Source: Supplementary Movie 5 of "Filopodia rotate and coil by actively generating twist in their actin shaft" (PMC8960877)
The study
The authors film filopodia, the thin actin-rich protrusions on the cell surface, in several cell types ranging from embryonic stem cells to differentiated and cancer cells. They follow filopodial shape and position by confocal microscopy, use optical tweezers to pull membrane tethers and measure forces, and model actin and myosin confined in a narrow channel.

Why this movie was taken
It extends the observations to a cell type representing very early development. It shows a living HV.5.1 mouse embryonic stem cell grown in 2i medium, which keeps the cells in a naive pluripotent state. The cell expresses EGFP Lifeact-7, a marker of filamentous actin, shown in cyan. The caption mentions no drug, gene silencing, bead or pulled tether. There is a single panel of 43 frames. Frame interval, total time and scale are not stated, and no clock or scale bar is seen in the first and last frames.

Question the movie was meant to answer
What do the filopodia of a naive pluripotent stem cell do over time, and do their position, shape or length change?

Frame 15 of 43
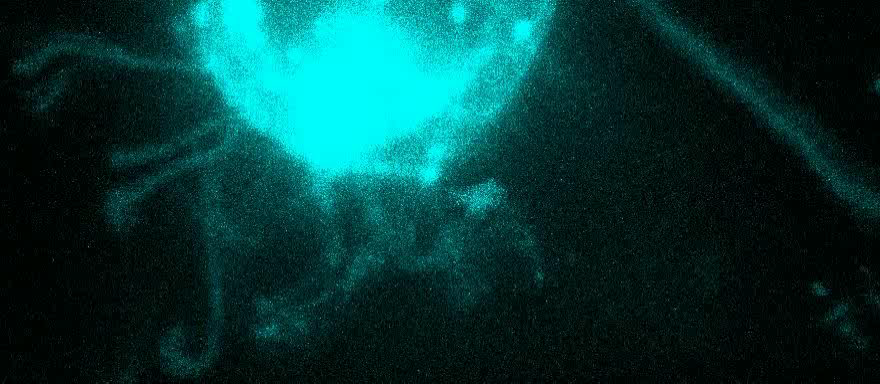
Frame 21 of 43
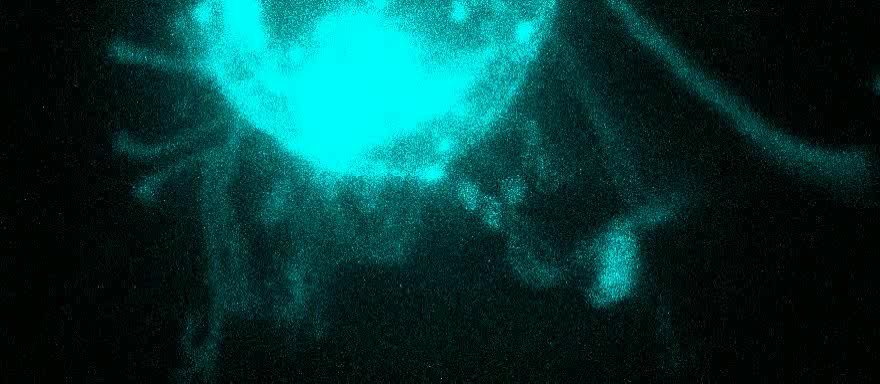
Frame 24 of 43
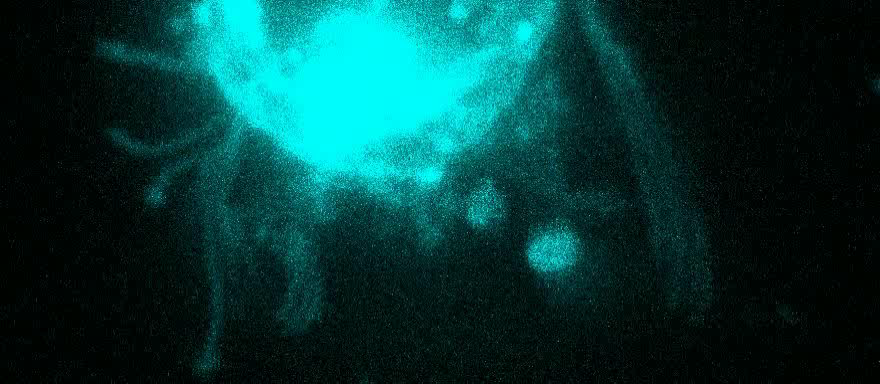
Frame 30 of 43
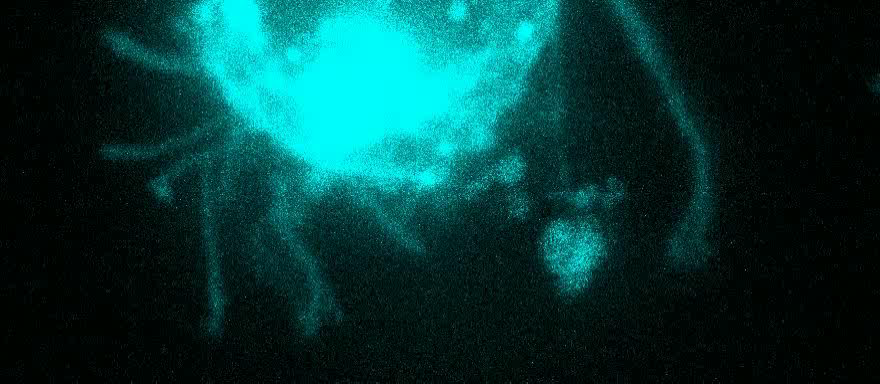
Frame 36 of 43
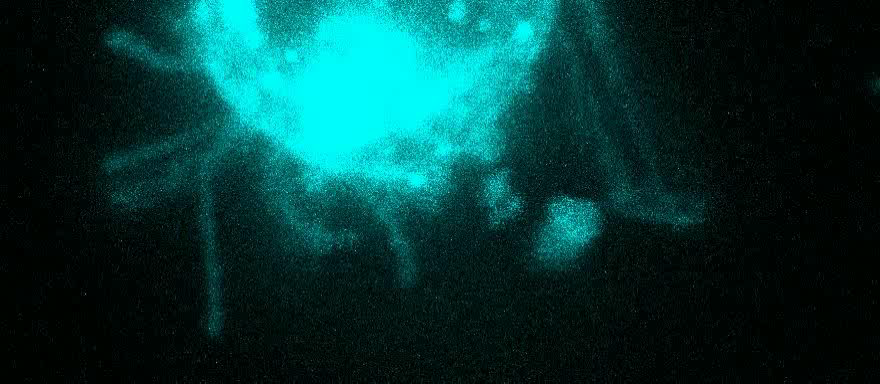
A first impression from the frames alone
The coiling filopodium loses its hook as its reach falls, then abruptly becomes straight and still. Seen: the end curls and loops in 15-21, has a small sideways foot in 24-26, and its reach shortens over 24-27 while that foot vanishes; afterwards shaft and tip stay almost fixed to frame 43. The shortening stops as abruptly as the bending. Inference: the coiled end may have been reeled in, the tip may have caught the substrate so the bundle is held taut, or the motor twisting it may have disengaged. Loss of the hook together with loss of motion hints that curl and motility share one cause.

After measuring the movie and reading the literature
Curled filopodium end vanishes, straight stub remains
In one thin protrusion on one mouse stem cell, the far end curled and then disappeared from view, leaving a straight shaft that had been just as straight and still before the curling began.

What cannot be tested comes first. There is no z-stack, adhesion marker or tension measurement, and this is 1 filopodium on 1 cell, with 0 repeats in 4 other movies judged by eye. The sequence is shown; its cause is not.

The first reader's sequence is real. A slender filopodium grows, curls at its end in frames 13-21, is briefly straight in 22, carries a small foot in 23-26, and from 27 on is a straight rod. Its end lies at y 377, 369, 353 and 339 px in frames 24-27, then at 333-339 in 17 of 17 frames. The foot is truly gone from the image: its box holds 2.7 units, and 15% of the old foot would give 5.3. Drift is at most 0.3 px in frames 9-43, and pixels are not frozen.

What changes the meaning is the earlier record. In frames 8-12, before any hook, the shaft was as straight and still as after 27: straightness 1.19 against 0.96 px, angular spread 0.44 against 0.67 degrees. Stillness is therefore a return to an earlier state. In between, the median shaft line stayed at x 213-220, but row-wise scatter rose from 1.0 to 2.6-3.8 px, partly through double images; I cannot say the shaft was motionless then.

The best account is that a distal overhang shortened and was lost down to its last bend. Traced length fell from about 200 to 155 px before the last step of about 27, and the last bend, y 338, matches the final tip, 339. Restraint of the shaft by the substrate is inference. Against it, the bend lay at 357-365 in frames 13-18, and the shaft brightened from 22.9 to 39.1 units, so height or focus may have changed. The chief rival, a foot turned along the line of sight, fits the same elbow and needs a z-stack to exclude. Left neighbours were equally quiet in 27-34, although lower and right ones kept moving. A caught tip or a disengaged motor has no direct support.

The source cites the movie only for rotation in stem cells; Figs 1, 5 and 7 do not show this event. Figs 2, 3, 4 and 6 were not opened as images. Nearest in print, non-adherent distal sections of fibroblast filopodia bend, fracture, recycle or move laterally while proximal adhesions continue. What remains new is a single stem-cell example.

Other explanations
(1) Foot turned along the optical axis or left the imaged range, real length unchanged. For: elbow at 338 and next tip at 339 is just what this predicts; shaft brightening suggests a change of height or focus; the source's filopodia rotate in 3D. Against: it must hold for 17 frames, and projected length was already falling. The lack of an end-on bright spot is weak evidence: the caption does not say whether this is a projection, a maximum projection need not show one, and the tip-to-shaft ratio after 27 (0.35-0.78) overlaps frames 22-24 (0.59-0.76). Needed test: z-stack; cannot be run. About 25%. (2) Plain retraction of a stiff bundle with no adhesion. For: same pixels; against: the constant end position afterwards. Needed: adhesion marker. About 17%. (3) Tip caught the substrate around frame 27 and was pulled taut. Against: equally straight before the hook, and in the source's model a held tip builds twist and buckles; not excluded, since lateral scatter did fall. About 4%. (4) Twisting motor disengaged, so curl and motility share one cause: the fall in scatter fits, the still period at 8-12 before any curl does not require it; untested. About 2%. (5) A second overlapping filopodium or blur made the hook: possible in 16, 19-21 and 23; frames 13-15, 17-18 and 24-26 show one continuous bent shaft. About 2%.

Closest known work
Nearest: PMC4167701 (opened, passages): in REF52 and human foreskin fibroblasts, filopodia with a non-adherent distal section show bending, fracturing, recycling or lateral movement of that section while proximal adhesions are unaffected, as noted before in fish fibroblasts. Same: mobile distal part lost over a steadier proximal part. Differs: beta3-integrin marked, fibronectin; here actin only, adhesion not shown. Left as new: one example in a 2i stem cell, and the match of last bend and final tip. Others: PMC8960877 (source, opened): coiling, rotation and apparent shortening by twist. PMC9068697 (opened, passages): growth-cone filopodia bend at transition zones, kinks can break; resting and searching types. PMC2910478 (opened, passages): adhesion proteins on stationary, mostly not on lateral filopodia. PMC6689027 (opened, passages): filopodia adhesion needs myosin IIA and formin. PMC3605414 (opened, passages): theory of filopodium stability. Romero 2012 and Bornschlogl 2013 seen only as references; not read.

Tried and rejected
Drift, repeated or codec-frozen frames, bleaching after frame 10 and lost sensitivity to the foot (add-back test) do not explain the foot's loss. Global arrest is rejected because lower and right filopodia stay active, but the left ones are equally quiet in 27-34. I rejected the claim that stillness first appears after 27. Withdrawn from my first version: that the shaft barely moved throughout the curl is shown only for median ridge position; row-wise scatter did rise. The tip-ratio argument against the z-turn is downgraded. Conservation of distal actin was not pursued because of haze; the shortest-path trace failed in frame 20.

